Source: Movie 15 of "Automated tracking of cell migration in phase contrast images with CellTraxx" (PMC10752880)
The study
The authors present CellTraxx, free software that finds and follows unlabelled cells in phase contrast time-lapse series, and test it on several cell lines and migration assays.

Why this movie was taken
It belongs to a single-cell random migration experiment comparing PC-3 cells (human prostate adenocarcinoma line, from a bone metastasis) with and without hepatocyte growth factor (HGF). This is the condition without HGF, one representative replicate of three. Cells were seeded sparsely in a 96-well plate and imaged in an Incucyte S3 with a 10X objective, every 10 min for 10 h (61 frames). There is one panel, with no fluorescent marker: the grey image is phase contrast. The colours are added by the software: each dot marks a cell belonging to an accepted ("valid") track, and the line behind it is its path so far. Colours only tell tracks apart. Cells without a dot are not in a valid track. The thin rectangle near the border is probably the analysis margin (not labelled). Scale bar 100 µm; no clock printed.

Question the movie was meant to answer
How do PC-3 cells move when no HGF is added, as the comparison for HGF-treated cells?

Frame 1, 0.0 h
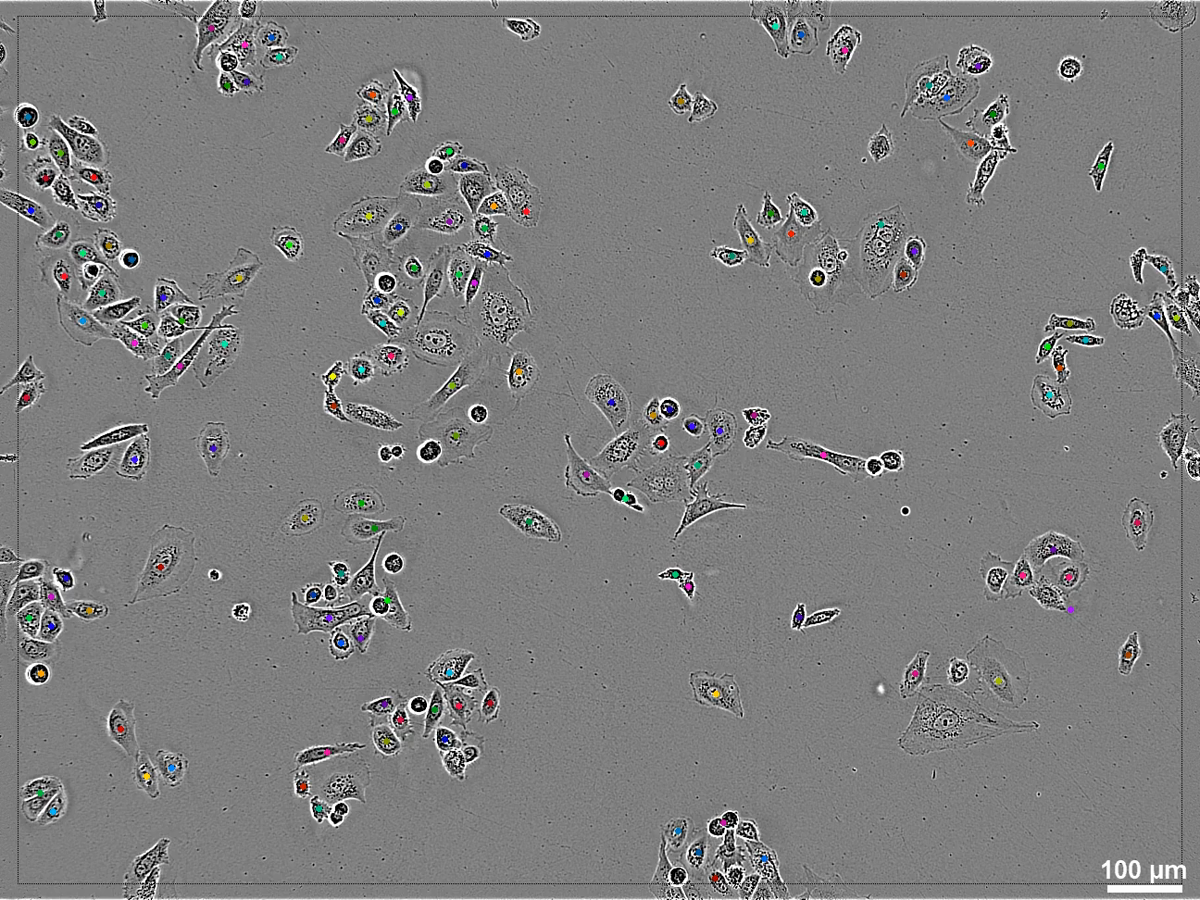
These PC-3 cells crawl on the well floor by pushing out actin-rich lamellipodia, gripping the substrate through integrin adhesions and pulling the rear forward with actomyosin. From other work, PC-3 cells lack PTEN, which favours PI3K signalling, and lack α-catenin, which weakens cadherin junctions. They also carry MET, the receptor that HGF activates to promote scattering and migration. With no HGF added, the film probes baseline movement: how far cells wander, how long they hold a direction, and whether neighbours separate.

Most cells have already attached and spread, but to very different degrees. Some are spindles with a long tail, probably polarized for crawling; others are compact and polygonal, and a few are very large and flat with a broad thin margin, perhaps polyploid. Despite sparse seeding, many cells sit in loose islands, leaving wide open ground between them. Granules and vesicles crowd around the nuclei, while the thin edges stay clear.

Scattered round cells with bright phase halos have little substrate contact. They could be in mitosis, poorly attached or dying, and touching round pairs could be new daughters; one frame cannot decide. No paths trail the dots yet, so shape only hints at who will move.

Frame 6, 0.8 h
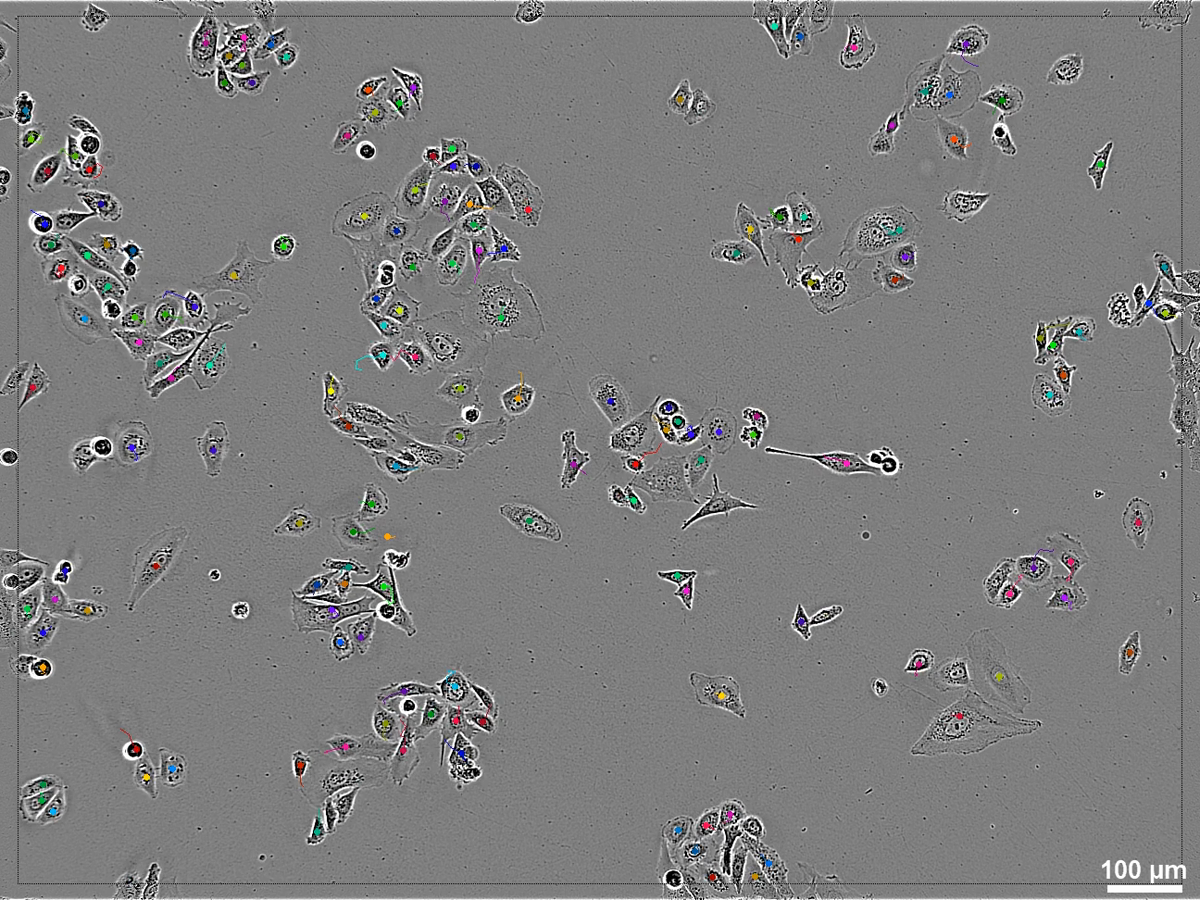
Cell division, as much as crawling, is reshaping this population. Several round cells flagged earlier prove to be mitotic: at the left cluster's edge one pinches into two, and a round cell below the central island splits early, its daughters flattening and elongating against the substrate by now. Others are entering rounding, including a slender spindle that became a bright-rimmed ball within about 20 min. Probably adhesions are being dismantled while cortical actomyosin tension rises. One lone round cell simply flattened without visibly dividing, so roundness alone does not prove mitosis.

Rounding also moves the cell centre: one elongated cell drew up toward one end, leaving a path of roughly 35 µm that reflects retraction rather than crawling.

True migration is uneven. A small cell left of the central island followed a curved path of about 55 µm, ending some 35 µm from its start, while many large, flat cells hardly moved, perhaps because their adhesions are broad or their protrusions poorly polarized. The islands largely persist.

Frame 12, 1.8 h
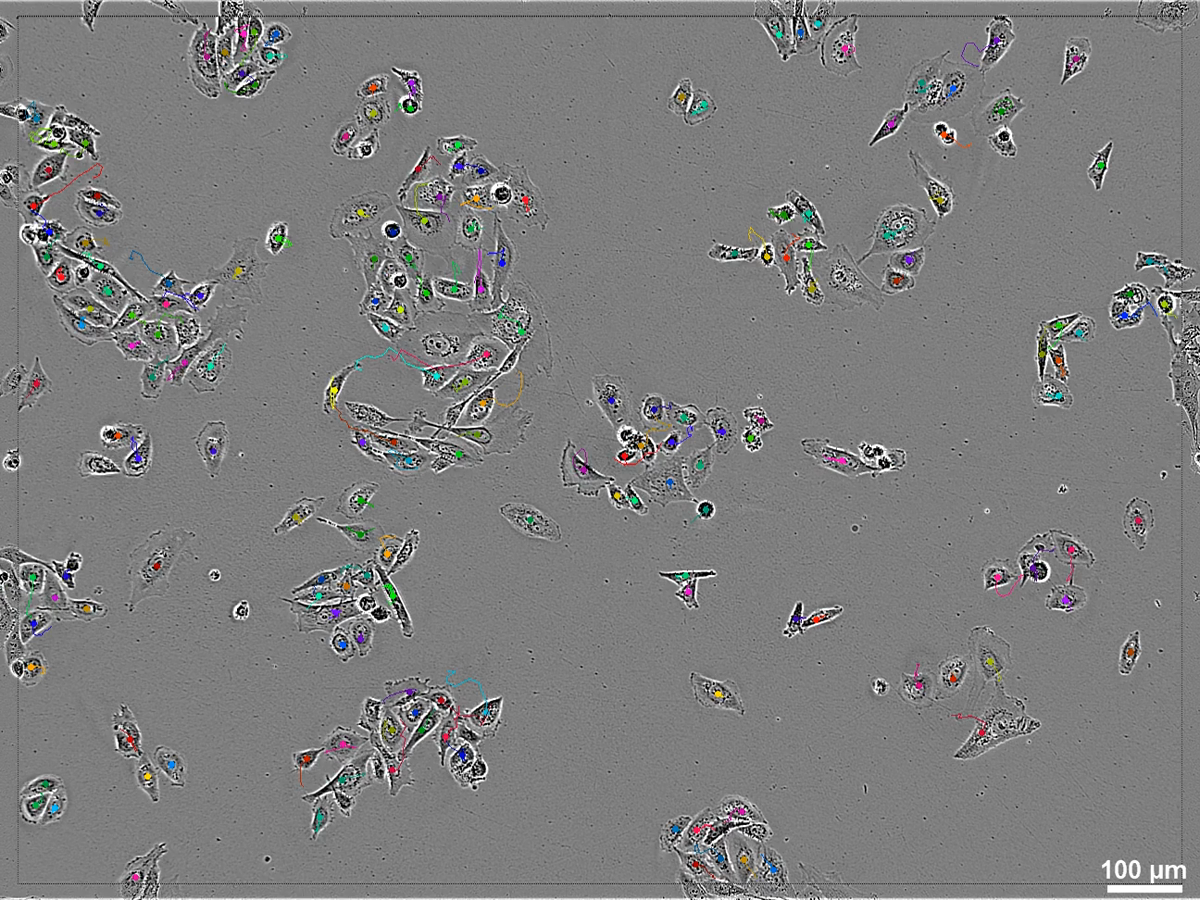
PC-3 cells can migrate quickly and persistently without added HGF, but only some do so. The small cell beside the central island, which earlier made a short curved path, now travels with its neighbour. The two move in the same direction, leader and follower, ending about 95 and 80 µm from where they were an hour earlier. A spindle slides along the outer edge of the left cluster, elongating and then shortening as it reaches cells ahead. Neighbouring edges may guide both routes.

Losing a rear does not guarantee progress. The long-tailed spindle right of centre reels in about 40 µm of tail, most of it between 1.3 and 1.5 h, probably as trailing adhesions fail under myosin tension, yet its body stays almost where it was.

Mitotic cycling continues. A branched cell beside the middle island becomes a ball between 1.2 and 1.3 h and remains undivided. A spread cell at upper right rounds at about the same time and shows two lobes by 1.8 h, consistent with cleavage. Several broad, flat cells barely move, and the islands rearrange internally without dispersing.

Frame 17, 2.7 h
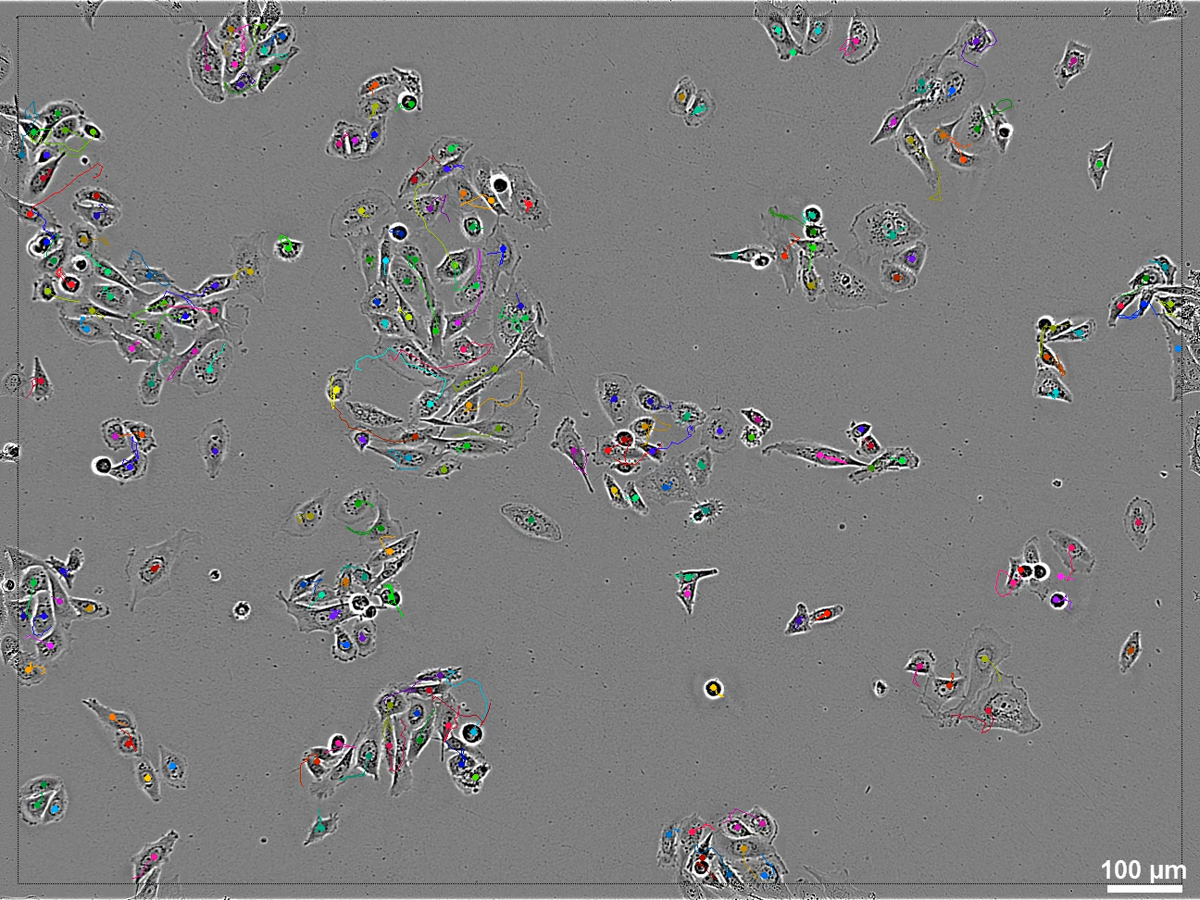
Mitotic turnover now changes the population more than dispersal does. An isolated, spread cell below the middle of the field stays flat until about 2.2 h, then is a bright ball by 2.3 h and remains one. With no neighbour to push it, the cell probably drives this collapse itself, as mitotic Cdk1 and RhoA signalling loosen adhesions and tense the cortex. The two-lobed cell at upper right has become two flattened, separate cells, confirming the suspected cleavage; its daughters regained adhesions within an hour. The ball beside the middle island pinches into two by 2.5 h, more than an hour after rounding, and by 2.7 h one daughter spreads with a ragged margin while the other is still round.

Migration looks intermittent. A small spindle at the central island's outer edge, on the earlier fast route, shortens but hardly advances. The spindle right of centre pushes one tip out by about 50 µm while its body follows by only about 30 µm, more extension than travel.

At the left cluster, a cell elongates and bridges to the flat cell beyond, so baseline motility can join cells as well as separate them.

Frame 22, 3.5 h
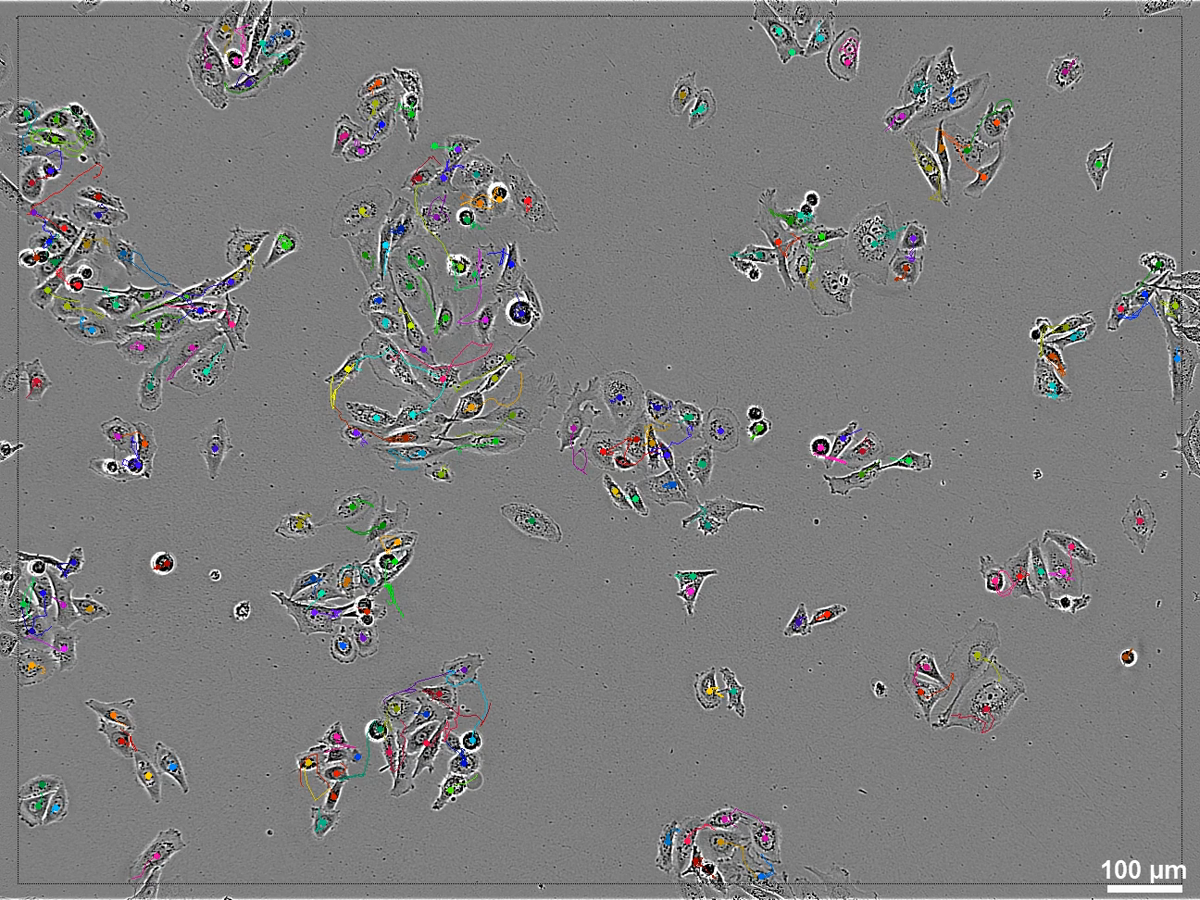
PC-3 cells keep cycling, and isolated cells show the sequence most clearly. The ball below the middle of the field cleaves by 2.8 h, about half an hour after rounding, and its daughters lie flat side by side by 3.5 h. This confirms the suspected mitosis: an actomyosin ring probably pinched the cell, then adhesions re-formed. At the middle island's left edge a round cell beside an already spread sister flattens by 2.8 h, so daughters of one division can re-attach at different times.

More cells enter rounding. The lone flat cell at left narrows to a spindle before becoming a ball by 3.2 h. The stretched spindle right of centre collapses into a ball by 3.0 h, so its extension did not become sustained migration. A broad, flat cell on the right side of the central island forms an unusually large ball by 3.0 h, consistent with high cell mass and possibly polyploidy. None of these three has visibly divided.

The small spindle on the earlier fast route re-elongates and appears to double back about 35 µm by 3.0 h, then stalls: persistence is limited. The left cluster's bridge holds.

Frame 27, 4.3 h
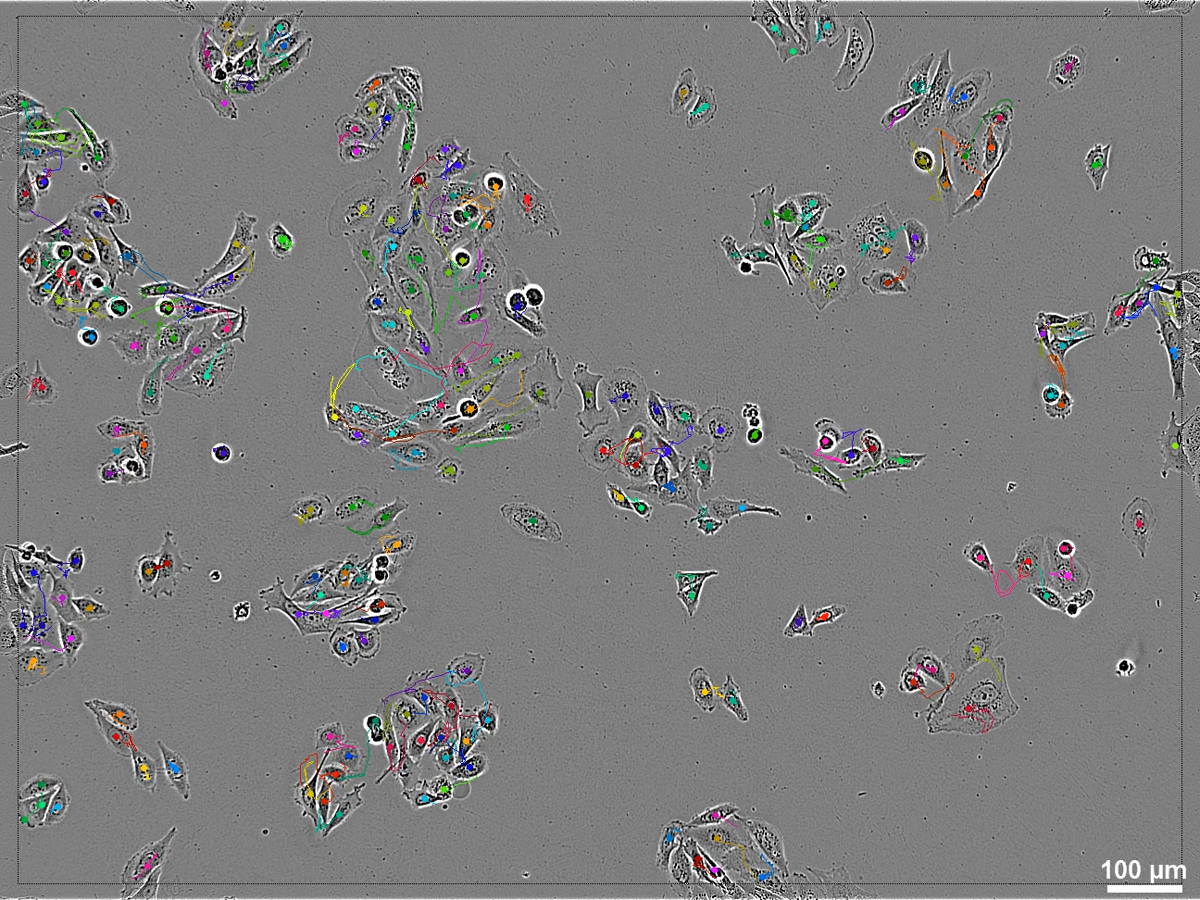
PC-3 cells complete several of the pending divisions. The lone ball at left cleaves between 3.8 and 4.0 h, and by 4.3 h its daughters spread with spiky margins, probably retraction fibres and new protrusions regaining grip. The spindle that collapsed right of centre is cleaving into two by 3.7 h. The unusually large ball splits into two by 4.2 h, more than an hour after rounding; this two-way cleavage neither proves nor excludes polyploidy. New cells replace them in rounding: an isolated spindle at left becomes a ball by 3.7 h and stays undivided, and three more round in the left cluster, consistent with unsynchronized cycling.

The small spindle on the central island's outer edge was only paused. It runs back along its old route for roughly 60 µm, mostly before 4.0 h, then slows against neighbours. It thus shuttles along the island border, perhaps guided by contact.

The left cluster's bridge changes form rather than breaking: the flat cell beyond it draws in its sheet by 3.7 h, then elongates alongside the bridging spindle by 4.3 h, so the two exchange an end-to-end contact for a side-by-side one.

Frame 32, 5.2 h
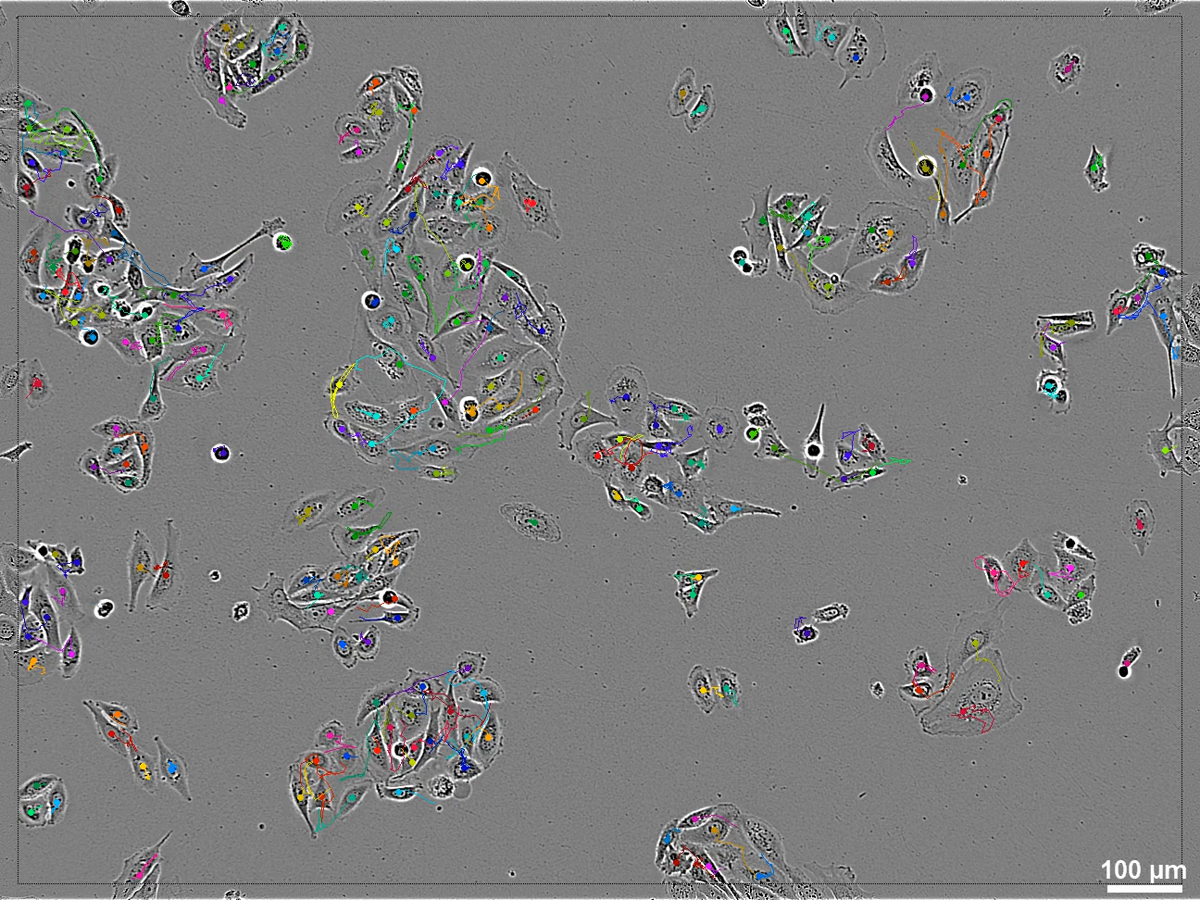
PC-3 daughters rebuild their grip quickly after division. The lone pair at left stretches into parallel spindles more than 100 µm long by 5.2 h, most of it by 4.7 h, and stays side by side, so division adds cells without dispersing them. Round pairs in several islands also flatten. Just outside the lower-left group, a spread cell rounds by 4.5 h and looks two-lobed by 5.2 h, probably in cleavage. In contrast, the isolated ball at left is still undivided after about 1.5 h. It may be held by the spindle checkpoint or be poorly attached or dying.

At the left cluster, the formerly flat cell that now lies along the bridging spindle sends a long, thinning arm to a compact cell farther out by 4.7 h. The compact outer cell rounds by 5.2 h while the arm still reaches it, so the cluster's chain of contacts grows by one cell.

The small spindle at the central island's edge reverses again, moving about 40 µm, mainly after 4.8 h. This supports shuttling along the border, probably by switching its front and rear.

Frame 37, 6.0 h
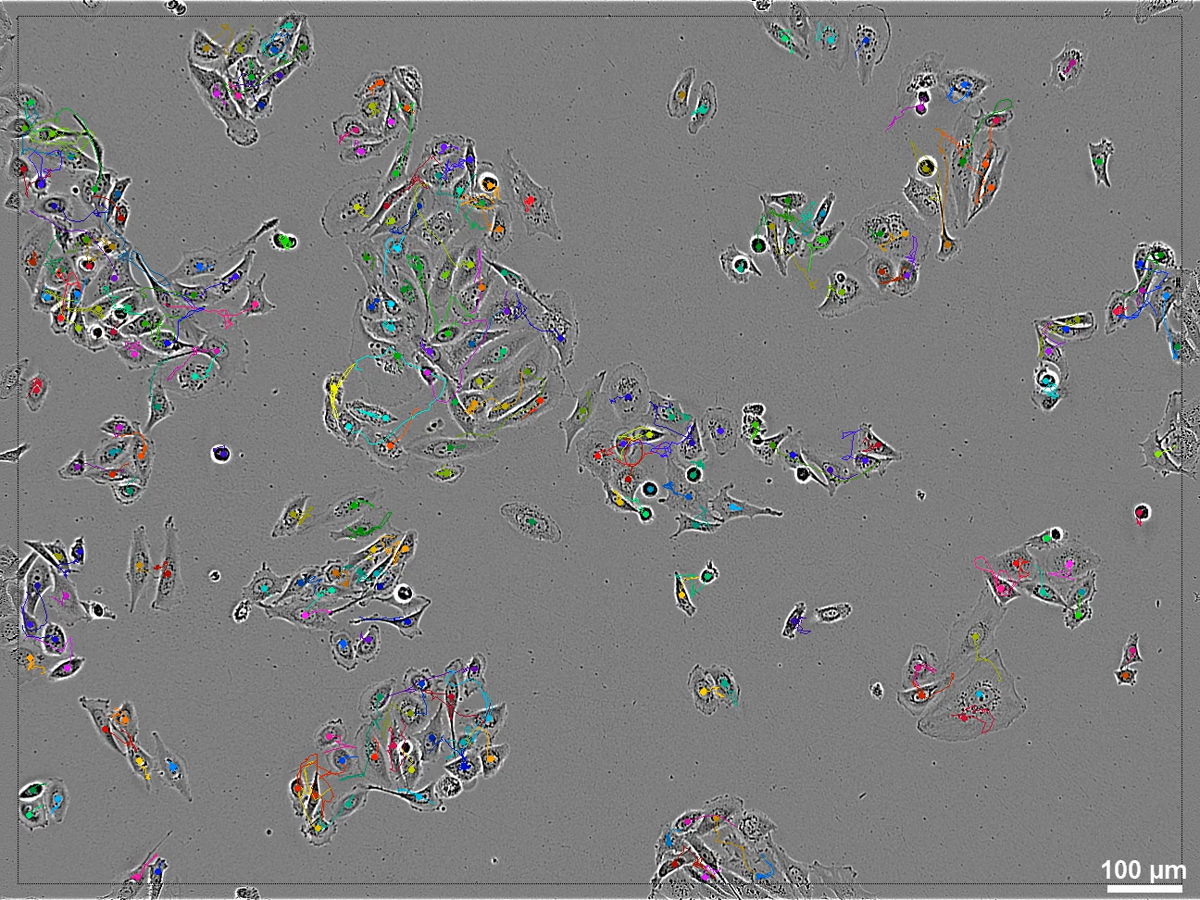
Mitosis continues across the field with little dispersal, and the outer cell at the left cluster now confirms why it rounded: it becomes two-lobed by about 5.7 h. The arm touching it thins, and its link to the parent body is hard to see by 6.0 h, so it is probably being retracted or stretched to failure. A ball on the central island's left side elongates by 5.3 h and leaves two flattening daughters. An isolated flat cell near the right border rounds by 5.5 h, and several middle-island cells follow. The lone left ball remains undivided after about 2.3 h, well beyond the 30–70 min that many cells here need from rounding to cleavage, favouring mitotic arrest, weak attachment or death over normal division. It is not alone: a ball in the upper-right group has also stayed round since about 4.3 h.

Crawling is local. A cell at the left cluster's outer margin advances about 40 µm outward, mostly from 5.5 to 5.8 h, then turns spiky and stops, perhaps losing a dominant front. The small spindle on the central island's edge pauses again.

